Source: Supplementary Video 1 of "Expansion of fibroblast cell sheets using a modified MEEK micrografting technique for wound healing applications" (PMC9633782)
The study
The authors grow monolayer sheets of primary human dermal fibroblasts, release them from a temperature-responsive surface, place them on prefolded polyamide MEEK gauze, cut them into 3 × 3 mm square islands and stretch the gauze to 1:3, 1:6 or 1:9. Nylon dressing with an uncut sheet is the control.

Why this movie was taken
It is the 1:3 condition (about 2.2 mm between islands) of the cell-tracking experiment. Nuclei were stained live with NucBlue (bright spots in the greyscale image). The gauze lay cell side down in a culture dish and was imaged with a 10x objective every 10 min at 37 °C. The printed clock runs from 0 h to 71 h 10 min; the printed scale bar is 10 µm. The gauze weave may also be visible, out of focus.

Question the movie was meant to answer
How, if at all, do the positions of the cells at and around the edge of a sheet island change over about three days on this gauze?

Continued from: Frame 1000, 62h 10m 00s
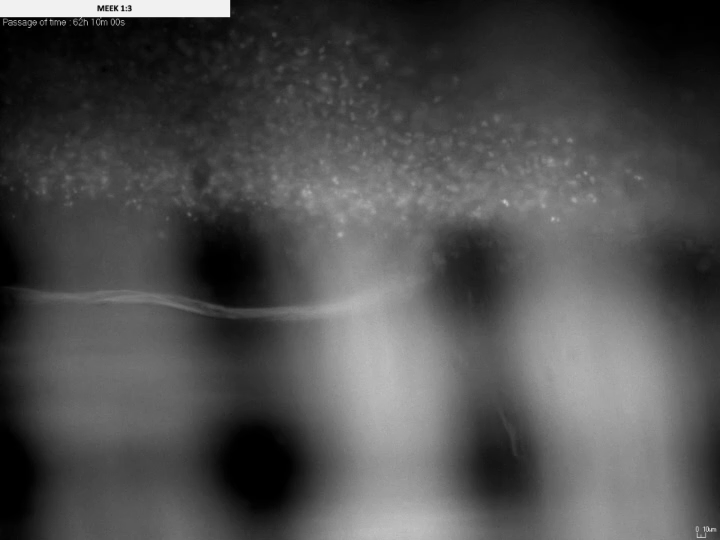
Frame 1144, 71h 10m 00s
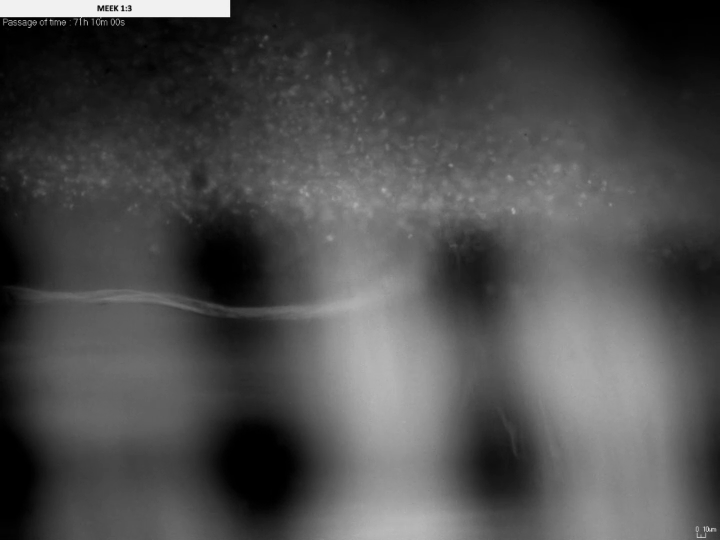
Sparse outgrowth continues as the island's edge relaxes outward. The follower resumes its outward course: it advances some 60 to 70 µm, and from about 66 h it draws out into long parallel streaks beside the stationary curved strand, the shape of a fibroblast stretched along its path. A compact body at the margin moves outward about 35 µm until 67 h, then turns and travels mostly along the edge, ending about 100 µm from where it began. Its restless change of heading fits a cell searching for footing. A nucleus-like spot follows it, and another elongated form lengthens in the gauze opening from about 68 h. Not all of these have resolved nuclei, so some strands could be matrix.

A bright nuclear pair at the margin moves about one nuclear width outward and one along the edge, while an isolated margin nucleus shifts a similar distance the opposite way. With the gauze fibre still, the sheet between them lengthens. This fits slackening contraction or outward pull, though flattening of a fold could look alike.

After 71 h the gap still holds only a handful of cells. Widespread dimming prevents counting and says nothing firm about death.

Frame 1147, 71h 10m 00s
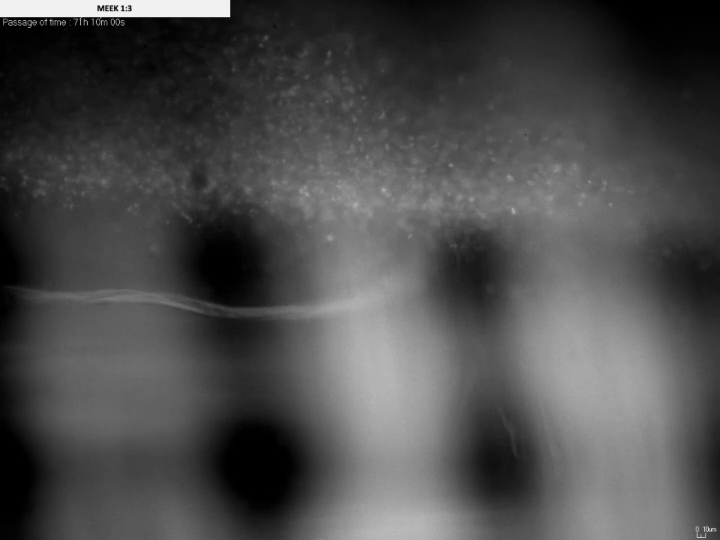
The fibroblast island shows no change: edge nuclei, the few bodies just outside the margin, the parallel streaks farther out and the gauze fibre all keep their places. The clock still reads 71 h 10 min, so this is probably the final time point held on screen, and its stillness does not show that the cells have stopped moving.

The end state supports two kinds of movement over three days. The island's cells mostly shifted together by a few nuclear widths, inward, back and forth along the edge, and later outward, as a coupled sheet under changing tension would. A few cells left it individually after about 28 h, one crossing the visible gap and out of the field, another ending about 200 µm or more beyond the margin. The gap remains largely unpopulated as far as focus and gauze haze allow. Whether poor adhesion to polyamide or strong sheet cohesion limits dispersal cannot be decided from nuclei alone.

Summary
The island is a coupled sheet of dermal fibroblasts. Cell contacts, secreted matrix and contractile tension set its shape, while adhesion decides whether edge cells can leave. NucBlue shows mainly nuclei, so force and adhesion are inferred. During the first 50 minutes gauze and sheet shifted by unequal amounts and loose nuclei drifted in the gap. The edge then drew in, fastest in the first hours, and by about 30 h lay some 10 to 25 µm inside its 50-minute position. Meanwhile it swung along its own length, turning at about 3.5, 15.5 and 23 h, by up to two and a half nuclear widths at one end, while the gauze fibre hardly moved. From about 28 h nuclei stepped out of the margin. From 38.5 h a spindle-shaped body crawled away at 15 to 30 µm per hour, dragged a pre-existing strand aside at 44 to 46 h, and left the field by 60 h. A second body followed it. From about 36 h most of the edge relaxed outward, apart from a local recoil at 57 to 59 h when a projection vanished.

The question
The movie answers it largely. Most cells at the edge move collectively, by tens of micrometres: inward for about 30 h, then outward. At 71 h the margin is near its 50-minute position along much of its length, slightly beyond it in the middle and still about 20 µm inside it at one end. A few cells migrate individually, after a delay of more than a day. The leader travelled roughly 400 µm, ending about 300 µm beyond the margin, and the follower ended over 200 µm out. The follower's nucleus can be traced back, with some uncertainty at its 44 h jump, to the margin near 29 h. Nothing approaches populating a 2.2 mm gap. Distances rest on a very short printed scale bar, and dimming, defocus and gauze haze could hide other emigrants. In a companion movie on an open mesh, apparently the nylon control, openings that are empty at 40 min contain many nuclei by 71 h, so the same kind of sheet can spread more freely on another carrier.

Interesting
1. The emigrants left from one short stretch of edge and used nearly the same path, and the passing leader displaced a strand. Leader cells may lay matrix or align fibres that followers use. Confidence is high that cells travelled, low for guidance. The route begins over a dark gauze opening, which may only give better contrast. Confocal imaging of labelled actin, fibronectin and gauze would show what the cells grip.

2. The sheet slides back and forth along its margin in a graded way, over roughly 20 h per cycle. This suggests stored tension being redistributed through a cohesive layer. Confidence is high for coordinated movement and moderate for tension, since folds could flatten or tilt. Fibroblast sheets elsewhere contract on release even when drugs alter cytoskeletal remodelling [PMC13274700], so matrix elasticity should be tested alongside myosin, with laser cuts and imaging in depth.

3. Many nuclei look smaller and dimmer by 52 to 71 h. Compaction or death is possible, but bleaching and defocus could explain much of it; confidence is low. Hoechst-type dyes can inhibit proliferation at quite low doses, and their excitation can be phototoxic [PMC11468280]. Viability probes, focus stacks and unstained or rarely illuminated controls would show whether imaging itself limited migration.

